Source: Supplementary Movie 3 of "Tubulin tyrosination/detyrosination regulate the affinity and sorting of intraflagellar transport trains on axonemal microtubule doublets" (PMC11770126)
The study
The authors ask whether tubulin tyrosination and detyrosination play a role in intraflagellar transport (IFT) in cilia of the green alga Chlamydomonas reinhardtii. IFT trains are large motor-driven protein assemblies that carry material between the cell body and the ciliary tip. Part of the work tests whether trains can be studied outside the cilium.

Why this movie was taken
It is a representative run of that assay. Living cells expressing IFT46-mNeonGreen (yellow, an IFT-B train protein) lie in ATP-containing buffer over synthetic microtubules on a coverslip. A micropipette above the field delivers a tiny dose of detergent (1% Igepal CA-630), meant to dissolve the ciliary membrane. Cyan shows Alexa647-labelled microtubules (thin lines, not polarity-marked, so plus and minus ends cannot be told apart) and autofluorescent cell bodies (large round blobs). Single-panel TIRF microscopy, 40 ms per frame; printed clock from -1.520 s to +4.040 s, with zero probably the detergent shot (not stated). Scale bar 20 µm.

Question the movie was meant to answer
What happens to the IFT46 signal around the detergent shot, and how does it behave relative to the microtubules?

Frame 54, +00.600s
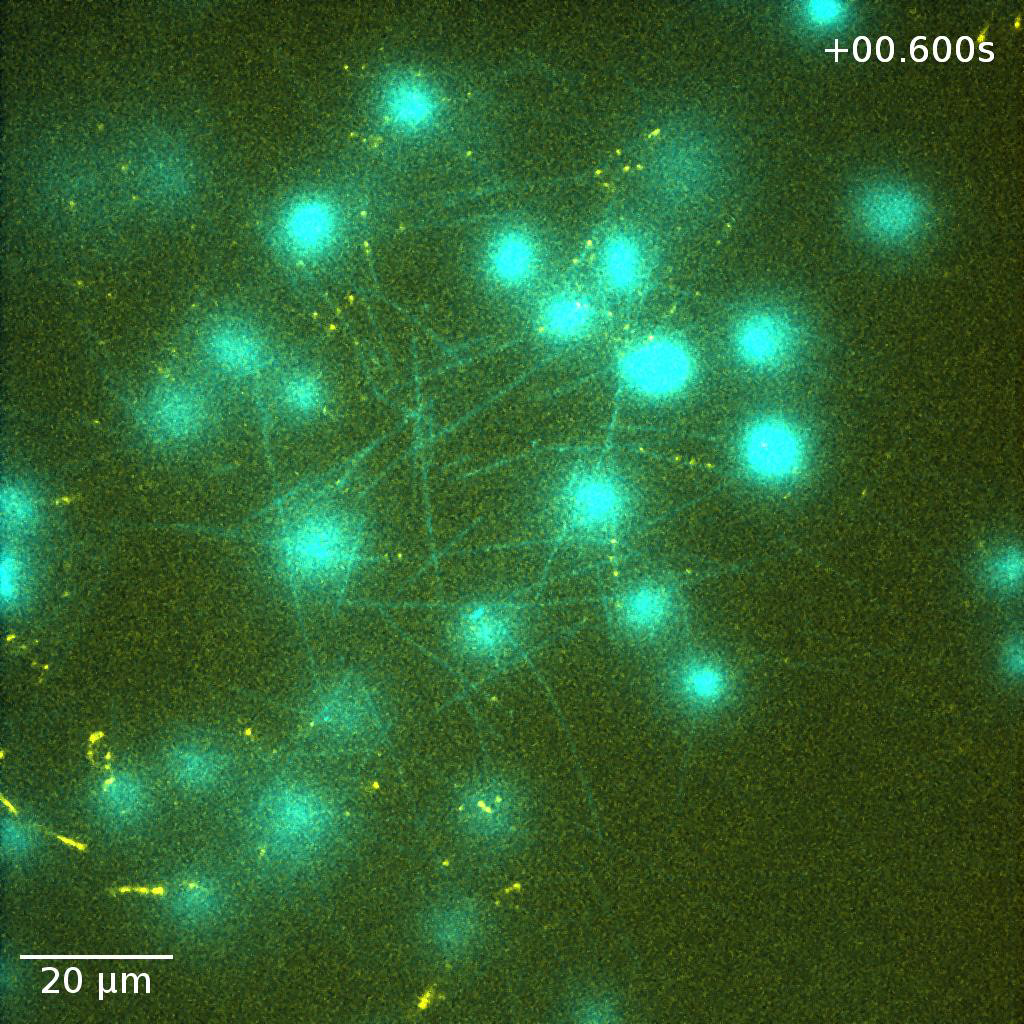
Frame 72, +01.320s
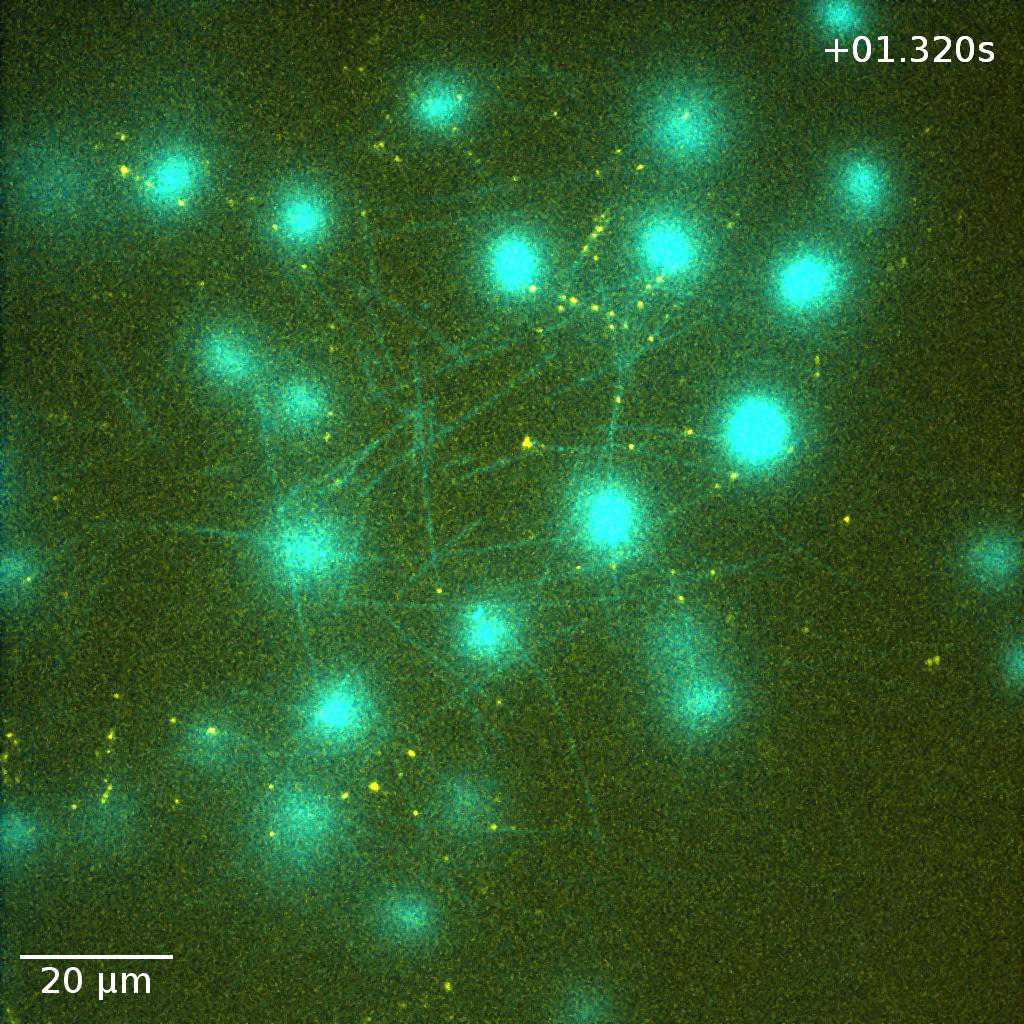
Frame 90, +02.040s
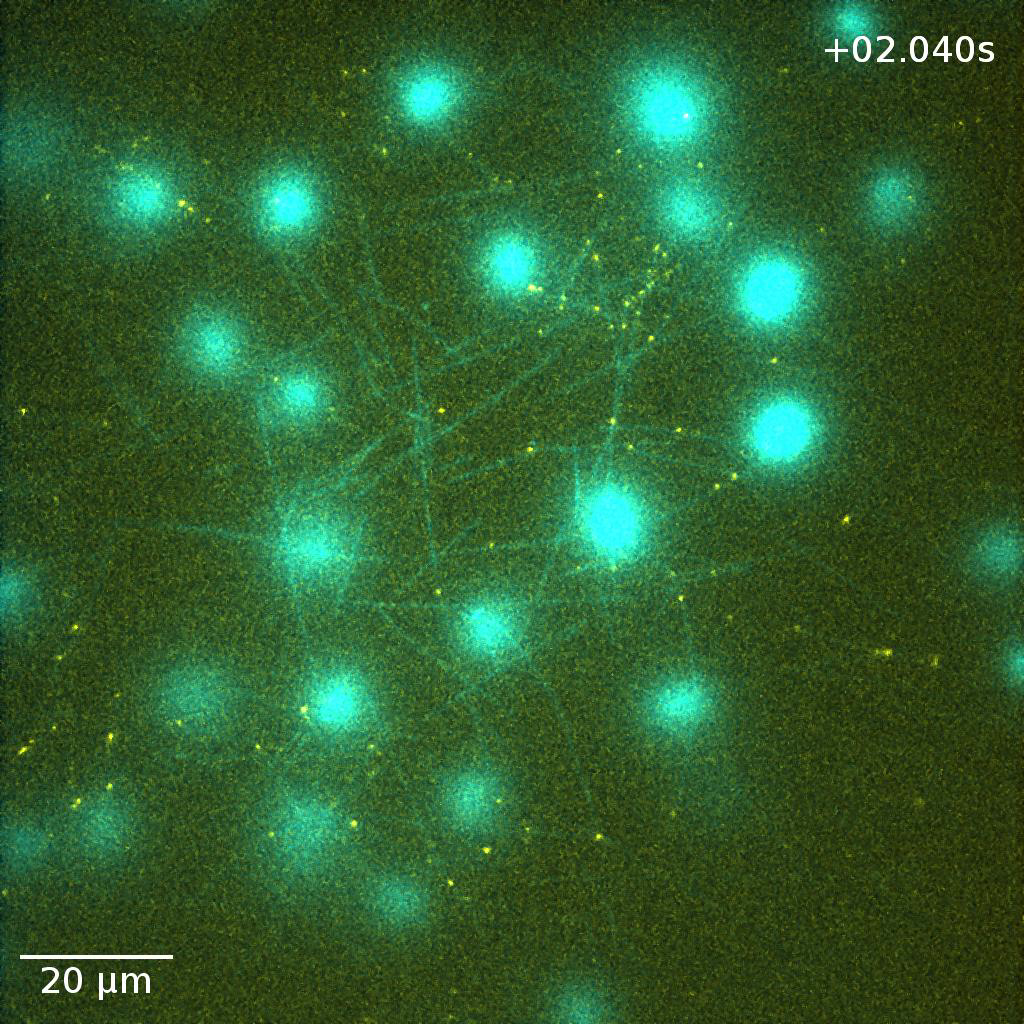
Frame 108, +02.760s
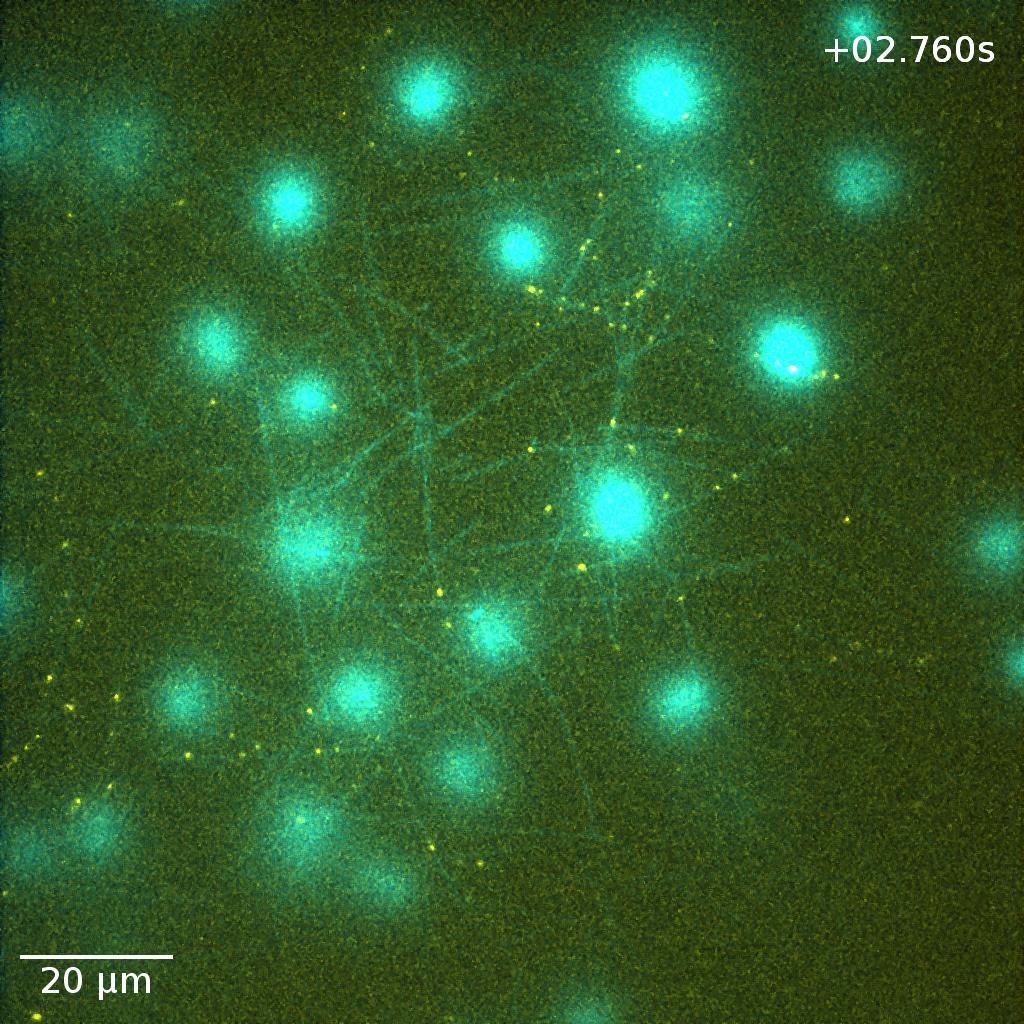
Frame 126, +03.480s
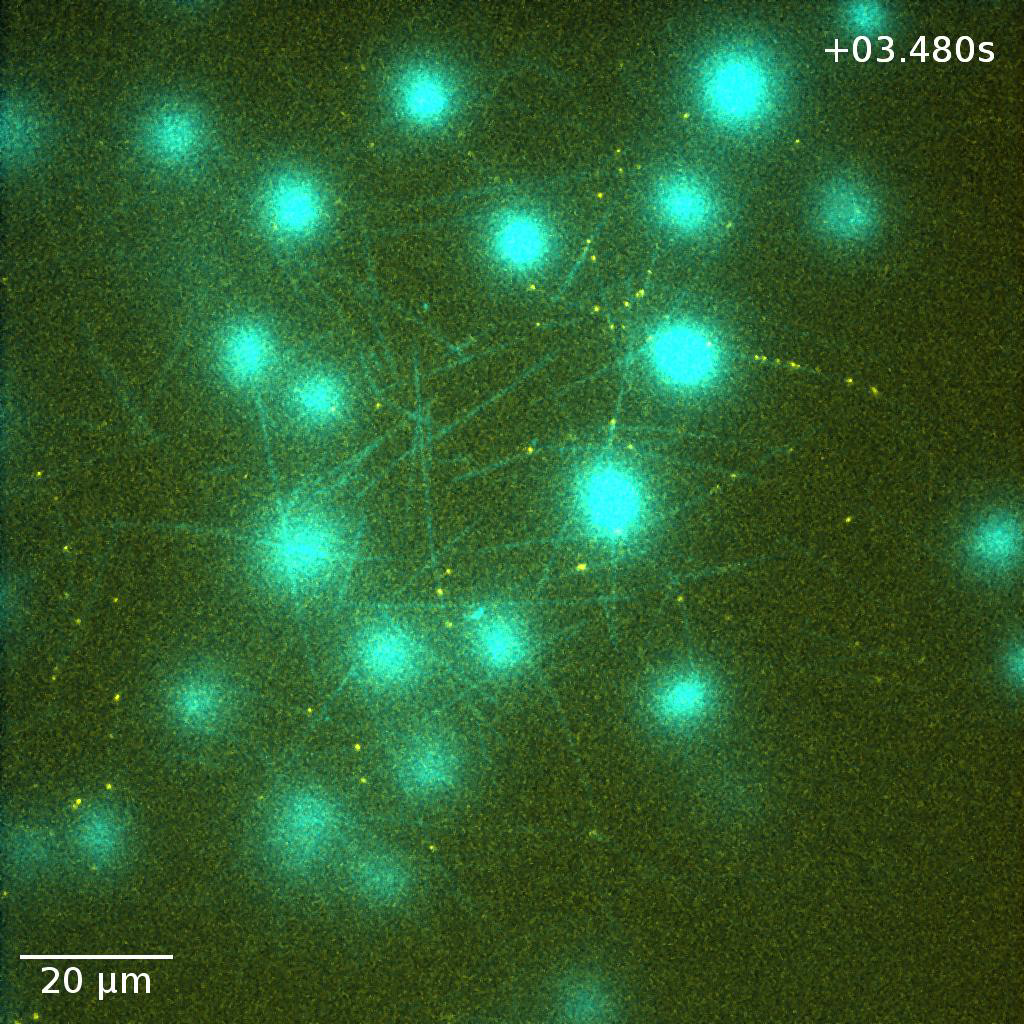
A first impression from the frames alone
Released IFT trains run along bare microtubules at about the apparent speed of trains inside intact cilia. Seen: from about +0.24 s, IFT46 puncta follow straight filaments, mostly near 11-13 µm/s by the printed clock. Tipward trains in intact cilia of the same movie measure about 10-12 µm/s. Known: anterograde trains move near 2.1 µm/s, so the clock is probably compressed and only the ratio within the movie is safe. Inference: trains leave with active motors, and neither the ciliary membrane nor the doublet lattice is needed to reach normal speed. The tracks probably lack much of the axonemal tubulin modification, so any role for modification may lie in track choice rather than speed.

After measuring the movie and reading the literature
Freed transport trains keep roughly their normal speed
Protein trains released from algal cilia run along bare lab-made microtubules at about the speed of outward trains inside the cilia, which is already a headline result of the source paper.

IFT trains normally run in the narrow gap between the ciliary membrane and the doublet microtubules. Do they need either to keep their pace? Two tests the claim needs cannot be run on this movie: matching runs by direction, since the microtubules carry no polarity marks, and removing ATP. The paper did the first.

After the detergent shot cilia dissolve and IFT46 puncta appear. About 100 make straight runs in many directions while 131 tracks stay still, so flow or drift is excluded. Of 107 runs, 71 pass a strict test for lying on a cyan line and only 7 retrace a former cilium; 35 fit neither. With puncta masked out of the cyan image 88 of 107 pass at p<0.1, with a median of 12.3 µm/s by the printed clock. In 8 stretches of intact cilium, tipward trains run at 9-13, mean 11.6. The ratio of medians is 1.03, interval 0.92-1.23. The first reader's numbers hold. My run speeds leave out pauses, and several cilium stretches with shifting outlines gave values near 5 and were not used.

As a control, a membrane protein (FMG1b, Movie 5) gave 0 movers among 200 tracks outside intact cilia, against 58 of 216 here with the same tracker.

The printed clock is wrong by several-fold. Movie 4, from the same assay, gives 1.65-2.1 µm/s at 40 ms per frame, and the Methods pixel size differs from this movie's bar. Only ratios inside the movie are safe, as the reader said.

The weak point is the reference. The paper finds 82% of IFT46 runs are retrograde, yet the comparison here is with tipward trains. In Movie 10's single cilium, baseward trains were faster, 6.5 against 4.0. Runs in opposite directions on one line also tend to differ: 8 of 10 pairs by more than 1.4-fold, against 17% of 64 same-direction pairs. Two direction classes are probably pooled, and which is which cannot be told.

The paper settles this with polarity-marked tracks. Fig 3 is titled with the result and shows no significant difference for either direction; S9C shows speed unchanged by tyrosination state; Fig 5 shows landing changes instead. The reader's premise that these tracks lack modification is only partly right, since untreated brain tubulin is acetylated and partly detyrosinated. Purified kinesin-II at 1.62 µm/s on brain microtubules makes the result unsurprising.

Verdict: real, correctly read in the main, and already the paper's own claim.

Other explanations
1. Anterograde trains still on their own stripped axonemes. Against: only 7 of 107 retrace a prior cilium; 71 of 107 on cyan by the strict test. For: such trains exist (Movie 10, Fig 4), cilia swing before dissolving, and 35 of 107 are assigned to neither. As main cause 0.1; as a minority 0.6.
2. Flow or drift. Against: straight runs in many directions, 131 still puncta in the same field; Fig S6 shows no microtubule displacement. 0.02.
3. Matching bias of the tracker. Against: it returns a separate 22-28 group, slow values, and 0 of 200 in the control. 0.05.
4. Two direction classes are pooled and the equality holds only for one. For: 8 of 10 opposite-direction collinear pairs differ over 1.4-fold in speed, against 17% of 64 same-direction pairs (permutation p=0.0004; opposite pairs alone p=0.014). Against: the pairs reuse tracks (17 distinct in 10 pairs), collinear does not prove the same microtubule, and some same-direction pairs mix (26/11). 0.55.

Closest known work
PMC11770126 (source, opened): same assay, same conclusion, with known polarity and far larger n. Nothing in the submitted finding is left as new. PMC7652414 (opened): purified Chlamydomonas kinesin-II runs at 1.62 ± 0.23 µm/s (n=55) on porcine brain microtubules, against IFT of about 2.1 (anterograde) and 3.6 µm/s (retrograde) in cilia; same idea that the motor sets the speed, but single motors rather than trains. PMC5662288 (not opened, abstract): train remodelling in intact cilia.

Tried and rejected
Parent-axoneme origin as the main cause. Baseward speed inside cilia of this movie: too weak to measure. A single clock factor: about 5 puts the bulk at the paper's retrograde average, about 8 to 9 at its anterograde average; not decidable. Kymographs of cilia with shifting outlines or no train lines were not used. One stretch (c21) was too short to score.

